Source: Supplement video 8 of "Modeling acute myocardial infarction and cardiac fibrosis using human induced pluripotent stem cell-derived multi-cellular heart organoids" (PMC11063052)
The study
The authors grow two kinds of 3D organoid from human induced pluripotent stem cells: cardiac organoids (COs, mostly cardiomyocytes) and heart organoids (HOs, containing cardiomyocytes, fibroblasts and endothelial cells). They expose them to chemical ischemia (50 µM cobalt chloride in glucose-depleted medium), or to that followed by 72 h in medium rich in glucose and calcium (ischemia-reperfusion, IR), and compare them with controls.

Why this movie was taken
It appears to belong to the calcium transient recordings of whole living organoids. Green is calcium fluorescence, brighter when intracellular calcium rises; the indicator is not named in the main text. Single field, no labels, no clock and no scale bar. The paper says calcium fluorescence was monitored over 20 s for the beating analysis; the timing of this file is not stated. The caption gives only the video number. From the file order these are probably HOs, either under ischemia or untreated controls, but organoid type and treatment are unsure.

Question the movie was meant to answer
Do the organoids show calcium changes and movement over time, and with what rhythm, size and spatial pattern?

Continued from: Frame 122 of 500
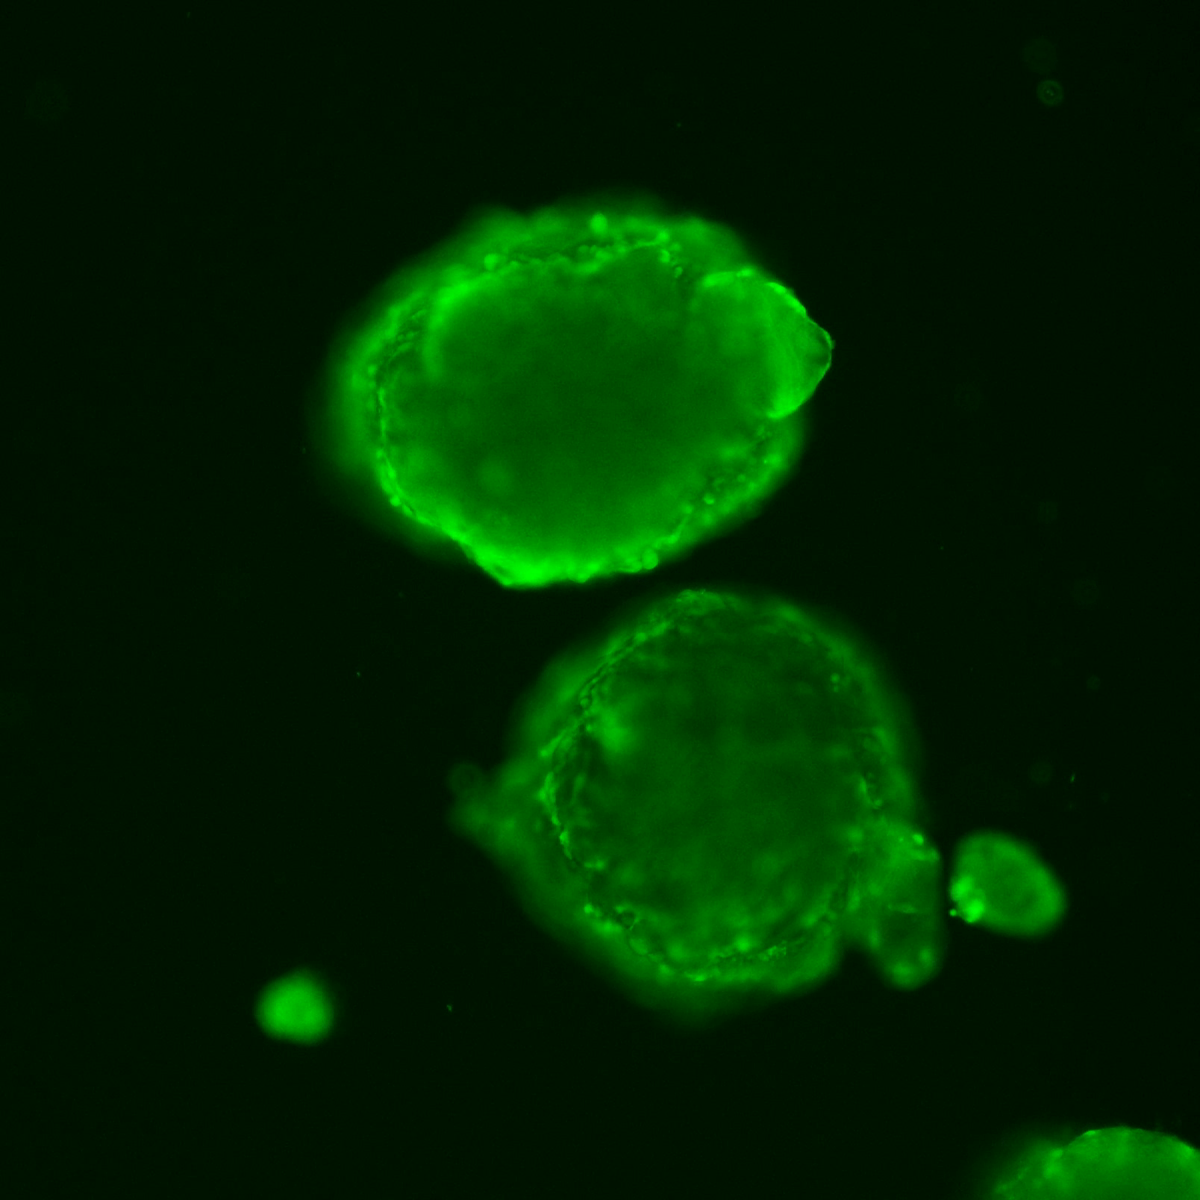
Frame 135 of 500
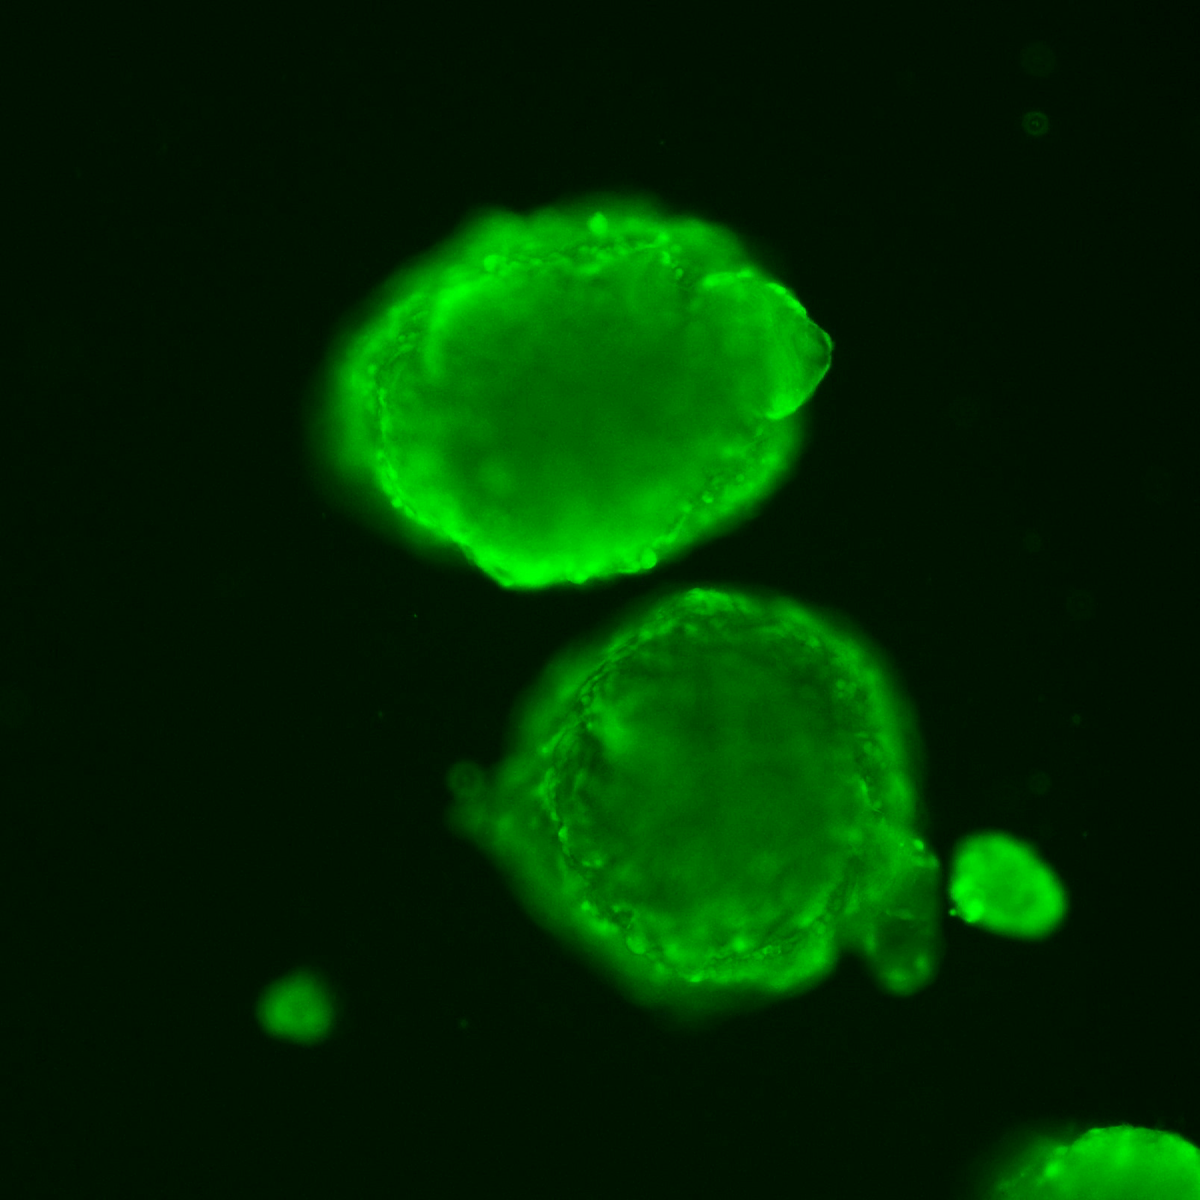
The organoids begin another round of beats, and the free aggregate has lost its lead. It and the round organoid both rest at frame 129 and are both lit by 131, so their offset has shrunk over successive beats, as expected of separate pacemakers with slightly different periods. The oval organoid is still at rest at 134, already about three frames after the round one, and is bright in the next image. Its lag has therefore grown since the last beat, which supports a slower pacemaker in the oval tissue.

The round organoid is at peak calcium at 133-134, yet the image at 135 shows it well into its decay. That fall is too large for one frame, so the recording probably skipped several frames here and the oval organoid's exact onset is lost. The rim toward the free aggregate again retains most signal, and the free aggregate stays high, repeating its longer transient.

The round organoid's flank bud still shows no clear calcium rise while the whole body turns with the beat, carrying the bud's tip along. The smallest aggregate clears its frame 122 transient by about 129.

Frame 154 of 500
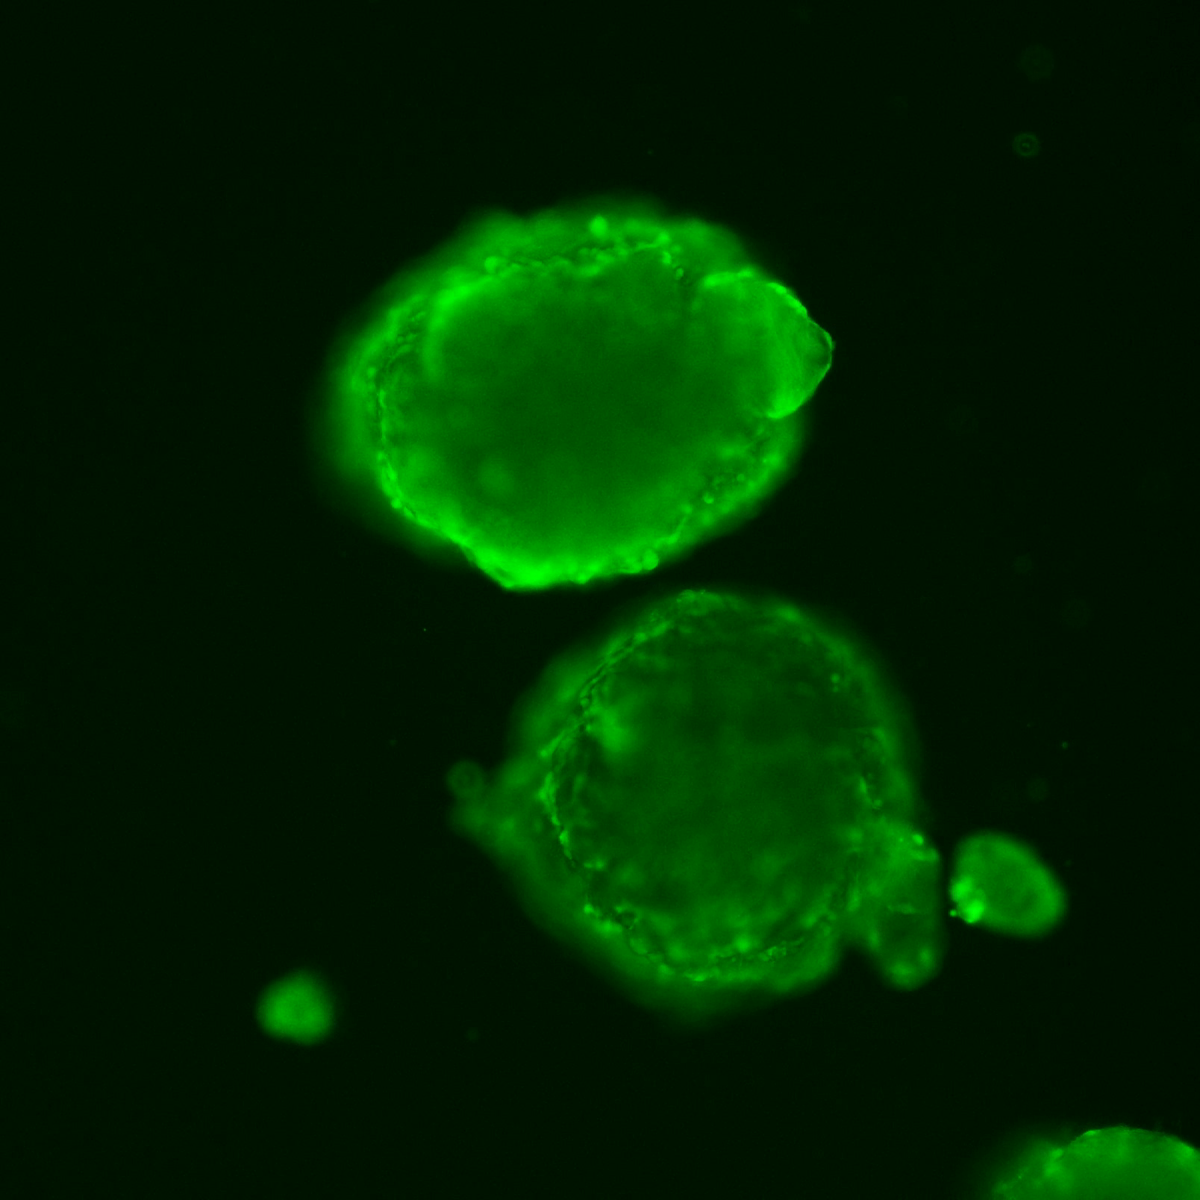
The large organoids are clearing calcium and entering the rest between beats. The round organoid continues to dim and is near baseline by about frame 146, then stays quiet through 154, while the oval organoid, which fired later, declines more gradually and is only about half cleared at the end. The partly visible organoid also fades.

The free aggregate behaves differently: it holds high calcium until about 146, then loses half its signal by 149. A sustained plateau followed by a faster fall fits a long action potential better than slow pumping alone; in iPSC cardiomyocytes action potential and calcium transient durations rise together (PMC6078349). The plateau slopes down rather than lying flat, so indicator saturation is unlikely to be the whole reason. Its edge granules stay bright, again suggesting dye-rich or non-cycling cells.

The smallest aggregate dims by 145 and fires again by 148, so its pacemaker still cycles while the large tissues rest.

As its calcium falls, the round organoid swings back from its turn and then lies still through the rest phase. The flank bud returns with it, without a transient of its own, so it is carried passively by the contracting and relaxing body rather than drifting.

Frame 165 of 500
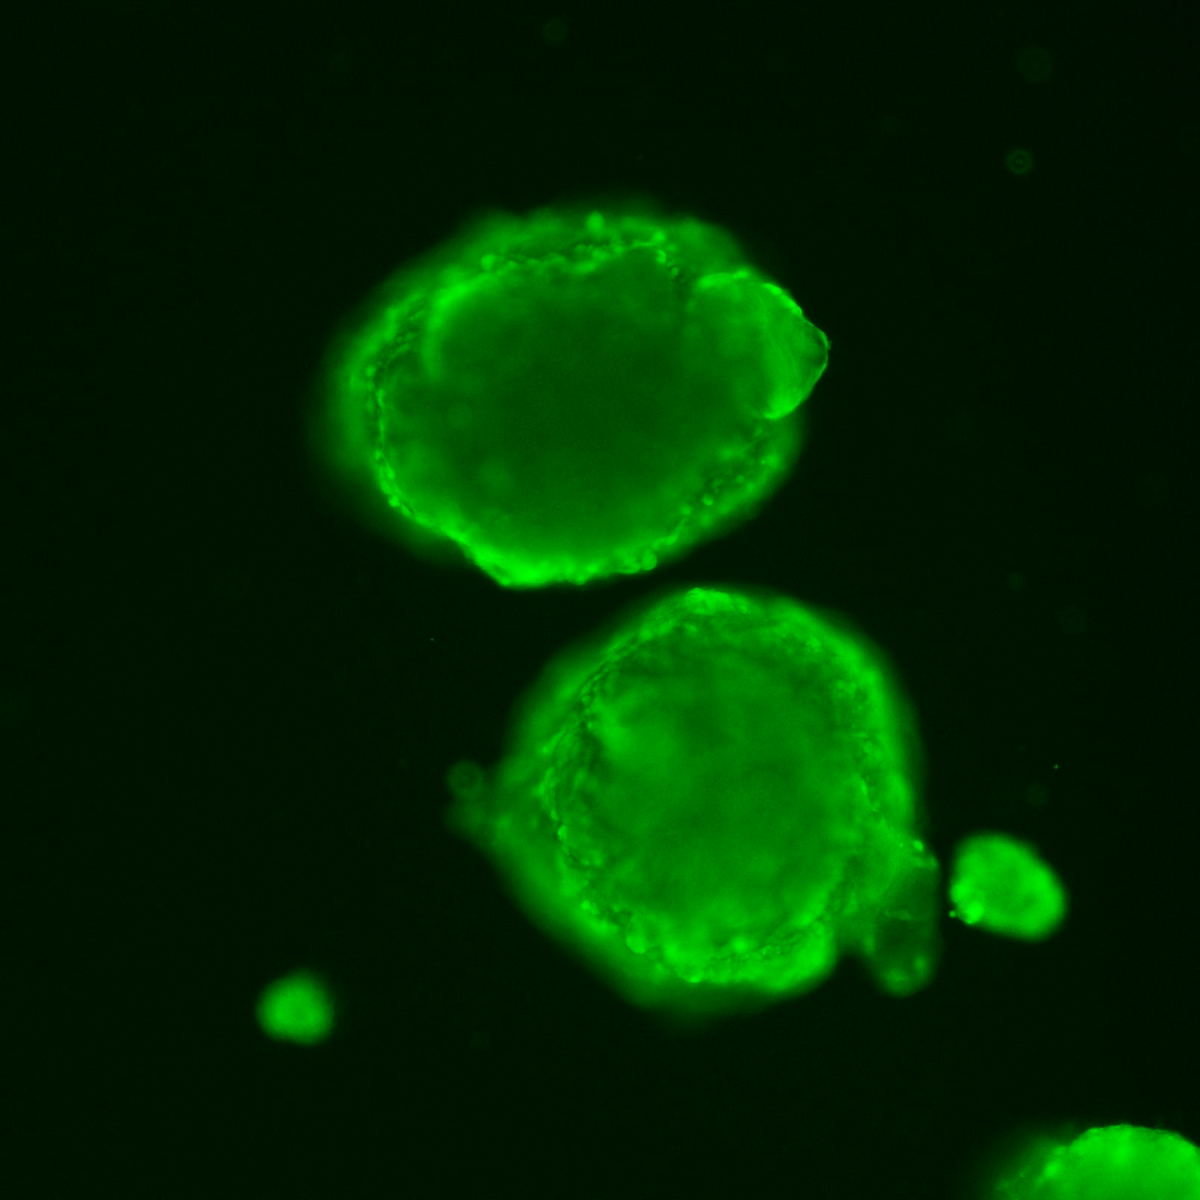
The round organoid and the free aggregate beat again, but now the round one leads. The round organoid rests through frame 158 and is lit across rim and centre by 159-161. The recording refreshes only every two or three frames, and within that limit the whole tissue rises together, as expected of gap-junction-coupled cardiomyocytes. Calcium climbs further to 163-165, most along the rim toward the free aggregate, which probably holds more cardiomyocytes.

The free aggregate rests until 161 and fires by 163. Across three beats it has gone from leading, to near-coincidence, to lagging, so I would now read its varying offset as steady drift: its pacemaker is slower, at about 32 frames per beat against about 30. Neither drives the other.

The partly visible organoid again follows the round one, by about three frames, and the smallest aggregate refires near 163, keeping its roughly 14-15-frame rhythm. The oval organoid is still settling back to rest. As the round body's calcium rises it turns again by about 2°, beginning a few frames after the rise, and carries the dim flank bud with it.

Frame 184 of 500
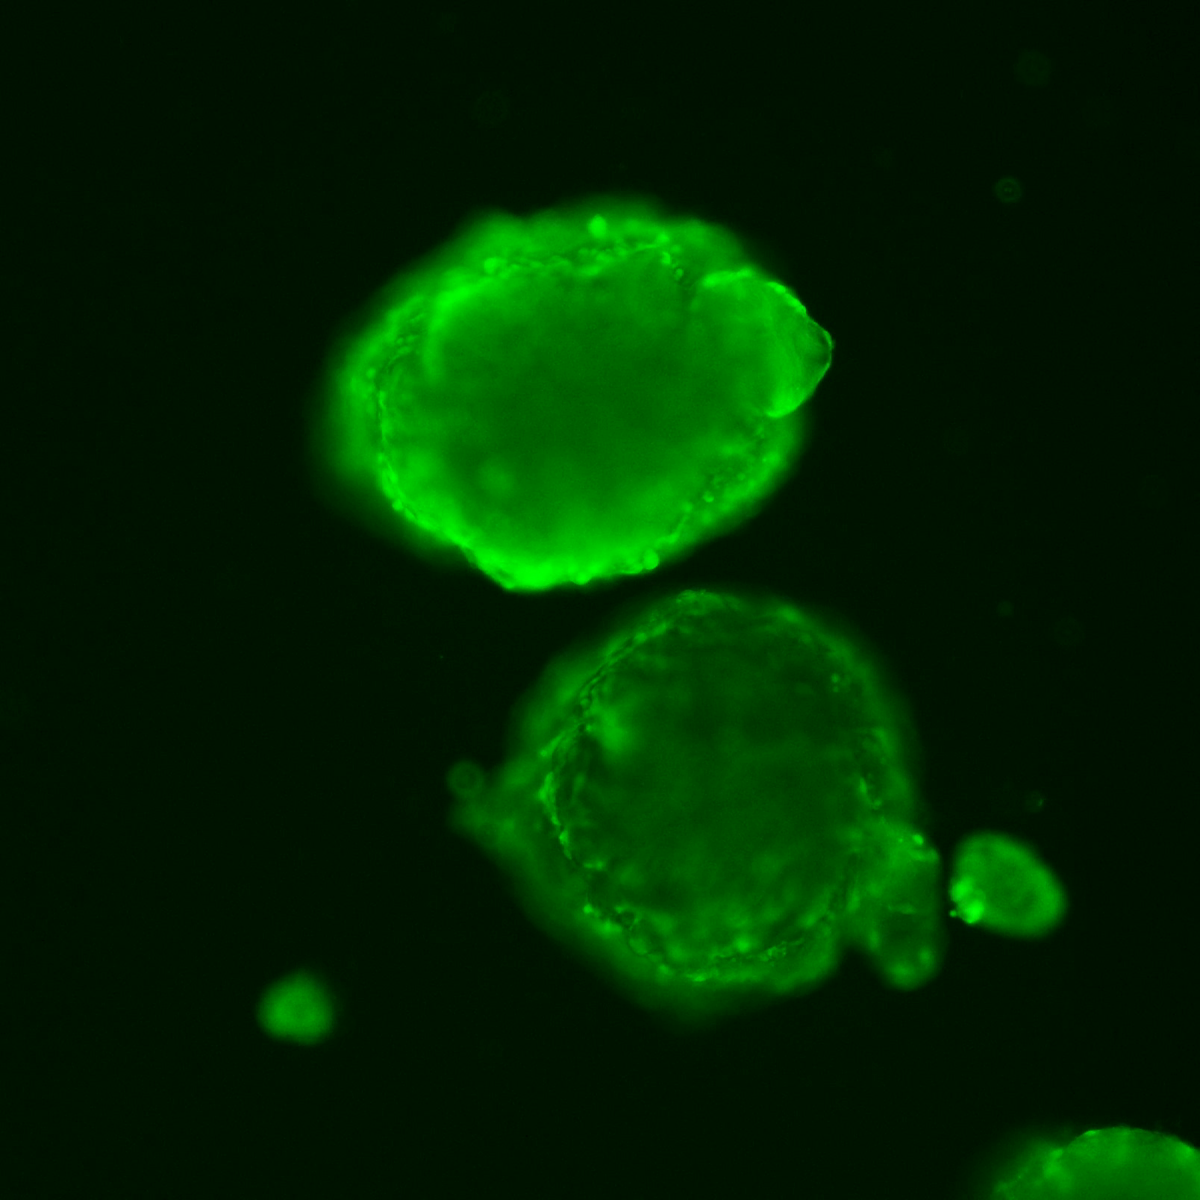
The oval organoid fires alone while its round neighbour rests. It stays at resting calcium through frame 171 and is bright by 175, about 37 frames after its last beat if that fell within the frames skipped between 134 and 142. This is close to the roughly 35-frame spacing of its earlier beats, so its pacemaker looks regular but slower than the round organoid's, at about 30. It fired just before the round organoid three beats further back and now trails by about 15 frames, as steady slippage predicts. Its calcium then falls slowly and is still raised at 184. Its edge and bud shift as calcium rises, as expected of contraction.

The round organoid clears its transient by about 175-178, the rim toward the free aggregate fading last, and swings back to its resting angle at about the same time. The flank bud returns with it. The free aggregate holds calcium high until about 178, then drops by 181-184, repeating its plateau and fitting its roughly 32-frame period. The smallest aggregate refires near 178, on its usual rhythm, while the partly visible organoid fades.

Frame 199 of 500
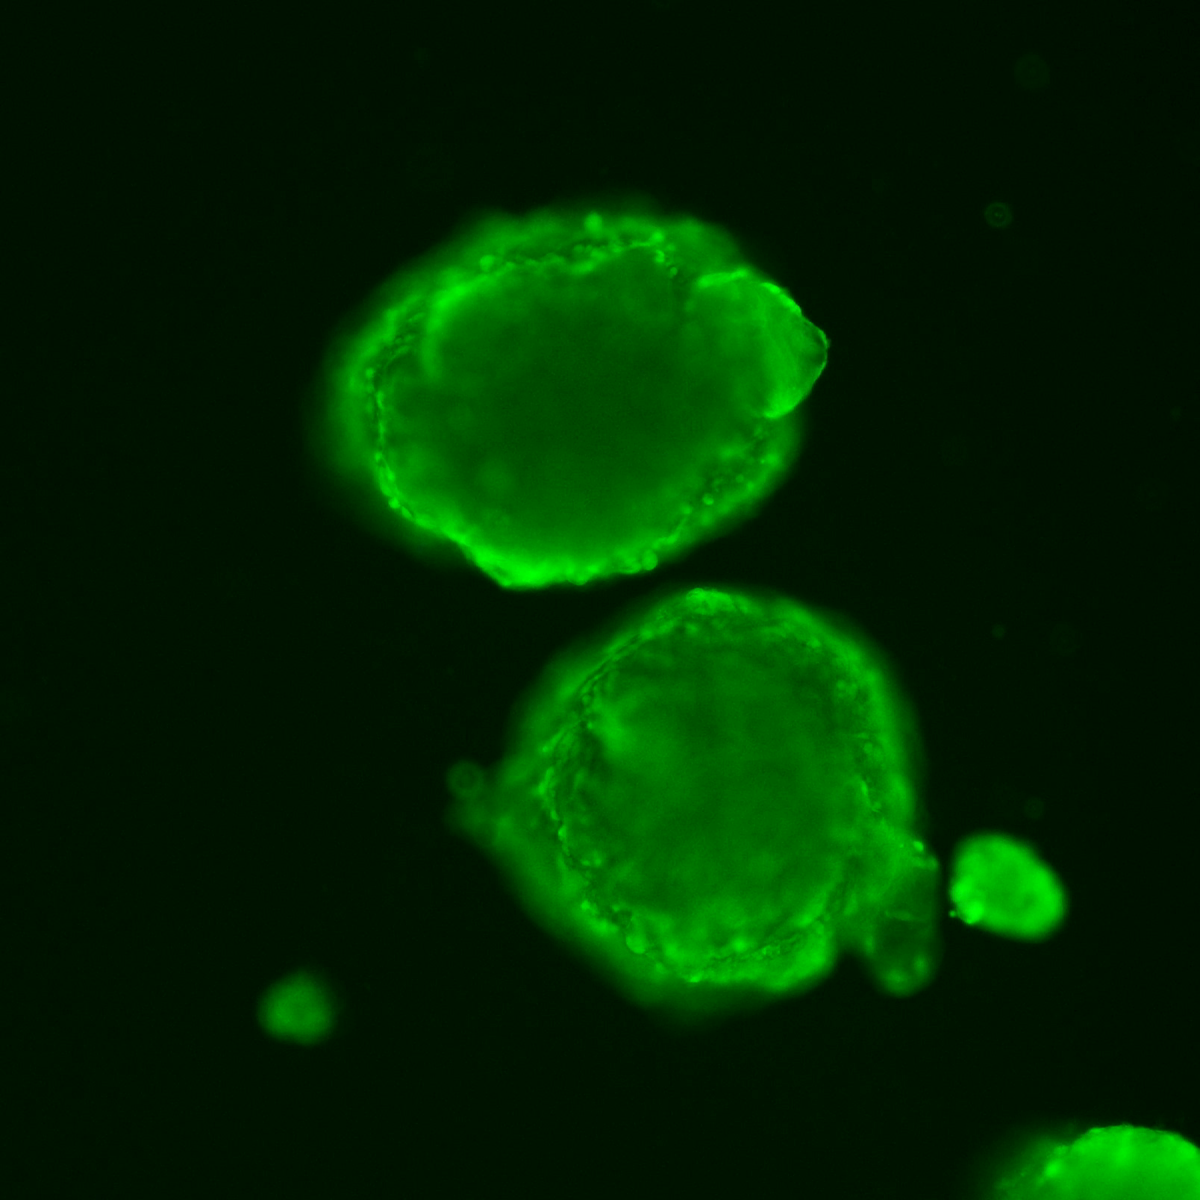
The round organoid fires again while the oval one finishes clearing its previous beat. The round tissue is close to resting calcium at frame 187 and is just beginning to rise at 189, then is lit across rim and centre by 191, another fast, well-conducted rise. It stays high through about 197 and is dimming by 199. This beat comes about 30-31 frames after the last, which the coarse sampling cannot distinguish from its usual 30. The partly visible organoid again follows, brightening by 194.

The free aggregate still rests at 191, brightens by 194 and keeps climbing to 199. Its lag behind the round organoid has grown a little more, to about three and a half frames, again fitting steady drift between two slightly different periods. The smallest aggregate fires at 191, roughly on its usual schedule, and clears by 197.

The round body turns by about 2° as its calcium rises, carrying the dim flank bud, while the free aggregate beside it stays nearly in place. That rules out whole-field drift and points to contraction of the round organoid's own cardiomyocytes, with the bud pulled passively.

